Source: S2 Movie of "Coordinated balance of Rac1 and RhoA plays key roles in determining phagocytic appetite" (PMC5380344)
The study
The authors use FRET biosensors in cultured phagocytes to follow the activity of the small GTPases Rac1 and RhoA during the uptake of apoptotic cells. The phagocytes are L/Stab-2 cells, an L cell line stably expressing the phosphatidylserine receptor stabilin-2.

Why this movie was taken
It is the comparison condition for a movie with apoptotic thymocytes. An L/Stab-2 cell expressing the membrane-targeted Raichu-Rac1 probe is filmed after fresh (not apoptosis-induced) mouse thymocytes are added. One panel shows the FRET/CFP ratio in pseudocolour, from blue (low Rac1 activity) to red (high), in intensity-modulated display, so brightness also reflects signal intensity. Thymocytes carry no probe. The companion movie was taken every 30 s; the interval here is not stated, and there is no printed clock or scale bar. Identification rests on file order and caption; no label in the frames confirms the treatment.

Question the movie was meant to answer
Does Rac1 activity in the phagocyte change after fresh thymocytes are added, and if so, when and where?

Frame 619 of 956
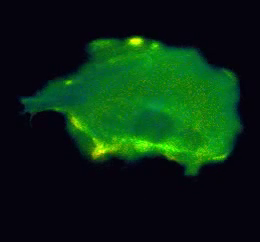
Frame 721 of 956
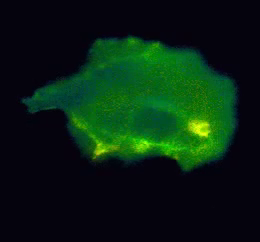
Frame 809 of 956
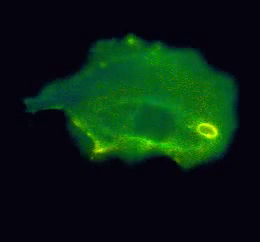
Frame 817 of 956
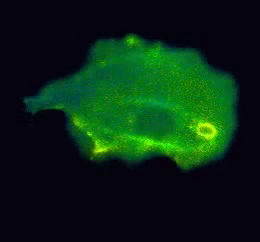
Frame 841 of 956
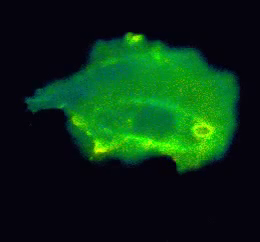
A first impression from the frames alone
The phagocyte repeatedly opens and collapses one Rac1-active cup before it becomes a smooth ring. Seen: a thin line (653) becomes a small ring with a pocket (681), a spiky star with little lumen (708), a notched patch (721), a thick ring (735), a smaller star (762), a nearly solid wedge (789), and finally a smooth thin-walled oval (809). The lumen therefore opens at least three times at one place while the wall stays at high ratio. The notes describe one collapse and reopening; the sheets suggest a longer stop-start sequence. Established: circular ruffles and macropinocytic cups use Rac1-driven actin and can fail before sealing. Inference: failed closures at a stable Rac1 domain, or an excitable Rac1-actin system that contracts and reopens until the wall relaxes. Star shapes suggest contractile or bundled actin pulling membrane inward. Folded membrane or a moving focal plane could mimic some of this.

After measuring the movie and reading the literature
A Rac1-active ring opens, shrivels, then reopens once
In one filmed cell, a small patch with high signal from the signalling protein Rac1 opens into a ring, shrinks to an almost filled star or wedge and opens again as a smooth oval within about five minutes, much as small 'breathing' circular ruffles in fibroblasts are already known to do.

What cannot be tested comes first: this file has no actin, phase, fluid or z data and no separate CFP and FRET images, so failed sealing, excitability and contractile star points are all inference. The count is one structure, in one cell, in one movie.

Late in the fresh-thymocyte control, this phagocyte makes one Rac1-active structure between nucleus and broad edge. The movie holds about 120 distinct images, each repeated about eight frames. Fig 2A prints this cell on a 0-60 min axis with the oval ring at 50 min, so each image is about 30 s.

The structure is real. It begins as a line at about 40.5 min, becomes a C-shaped wedge, fills in as a bar and then a star, and opens as a thick closed ring at about 46 min. It shrinks to a star with a pinhole and a nearly solid wedge at about 49 min, then opens as a smooth oval from about 50 min. Closed-lumen depth is 102-110 units in the first ring, 24 in the wedge and 60-120 in the oval; control sites never exceed 21. Normalising each image keeps this order. So the lumen opens twice with one deep collapse, not three times: the early 'pocket' at frame 681 is a side notch.

Several measurements limit this. The first lumen is shallow. Clipped green can hide a pinhole, and red still shows one at frame 775. The Rac1 colour is not constant: it peaks in the filled star, stays high through collapse and reopening, then fades. The cell margin widens as the first ring appears, although it stays equally wide in open and collapsed images, so whole-cell focus does not track the lumen; local height changes remain possible.

The best explanation is a small circular dorsal ruffle or macropinocytic cup that contracts and re-expands. In NIH 3T3 fibroblasts, small circular ruffles confined between nucleus and edge are reported to reappear at one place every few minutes and to 'breathe' (PMC4289068). Rings that stall (PMC5481797) and Rac1-driven cups that stay unsealed (PMC8203412) are also published. The main rival, a cup around a dying thymocyte, is not excluded, though a line and then a solid star leave little room for a rigid target; the paper's Fig 3 shows Rac1 falling before red cells are sealed in.

No similar ring was found in five other movies, but the detector was insensitive. The source paper prints the oval without comment and averages it away in Fig 2B. What is left as new is one event of a known kind seen with a Rac1 reporter.

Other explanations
1. Phagocytic cup reshaping around a thymocyte (some cells in a fresh preparation may be dying). About 20%. FOR: thymocytes were added; the paper's GFP-actin around red cells passes through lobed shapes before a smooth ring, and its Rac1 cup ratio falls before sealing (Fig 3A-C). The final ring is a plausible target size. AGAINST: starts as a thin line and solid star with little room for a rigid target, and the lumen almost vanishes mid-sequence. No phase channel, so not excluded.

2. Focus or tilt of one continuously open cup. About 12%. FOR: widefield, single plane; margin width rose from 5-6 to 7-8 px around f735-751; the first lumen is shallow. AGAINST: margin width stays 7-8 px in open images (f743 7.5, f807 8) and collapsed ones (f759 8, f775 7, f783 8), so whole-cell focus does not track lumen state; the outline itself changes from ring to star to wedge. Local height change is not excluded; this is the first reader's own refuting condition and it cannot be tested here.

3. Display artefact (clipping, scaling, chroma smoothing, codec) as sole cause. About 5%. Clipping can hide a pinhole, but red gives the same open-small-open order (pit 80 at f743, 13 at f783, 44 at f799) and per-image normalisation preserves it.

4. Two successive rings replacing each other at one site, rather than one reopening. Not separable at 30 s sampling; same class as the best explanation and counted within it.

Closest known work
Nearest: PMC4289068 (opened), circular dorsal ruffles on NIH 3T3 fibroblasts. Same: small CDRs in regions bounded by nucleus and edge reappear periodically at one position, with short expansion then closure; also 'breathing' expansion-contraction. Differs: phase contrast and LifeAct, no Rac1 biosensor, no thymocytes, wider ruffles (typically 5 um). Left as new: only that one such sequence is seen with a Rac1 ratio reporter in an L/Stab-2 cell.

PMC5481797 (opened): CDRs start at a spot, expand, reverse and collapse; pinned, oscillating CDRs are linked to failed macropinocytosis. Differs: actin imaging and model, no Rac1 ratio.

PMC8203412 (opened): macropinocytic cups stay unclosed until photoactivated Rac1 is switched off; about 70% then disappear without forming macropinosomes. Differs: macrophages, optogenetic.

PMC5380344, the source paper (opened): Rac1 falls before sealing of red-cell cups.

Abstracts only: PMC4634337 (Rac/Cdc42 inactivation needed to finish large phagosomes); PMC5154761 and PMC7616836 (Rac patches and stalled-wave cups); PMC8355319 (light-sheet macropinosome formation).

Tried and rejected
First lumen measurement had its search window too low and tracked the wrong patch; discarded and redone. A check skipped a few images (for example 767 and 831) by its duplicate filter; a check includes them and they fit the sequence.

Three openings: rejected, because the early 'ring with pocket' at 681 is a C open to one side with no closed pit.

'Wall stays at high ratio' for the entire sequence: rejected; it climbs from 0.36 to 0.70 and later falls to about 0.3.

Whole-cell focus as driver: not supported, since margin width does not alternate with lumen state, though it did widen once as the first ring appeared.

Per-image autoscaling: left open; a correlation meant to test it was cut off in the output.

A dark round area beside the site exists well before the ring (visible at f361-457); unidentified, and it could be an overlying object or vacuole.

No tool calls remained for further tests after a check.

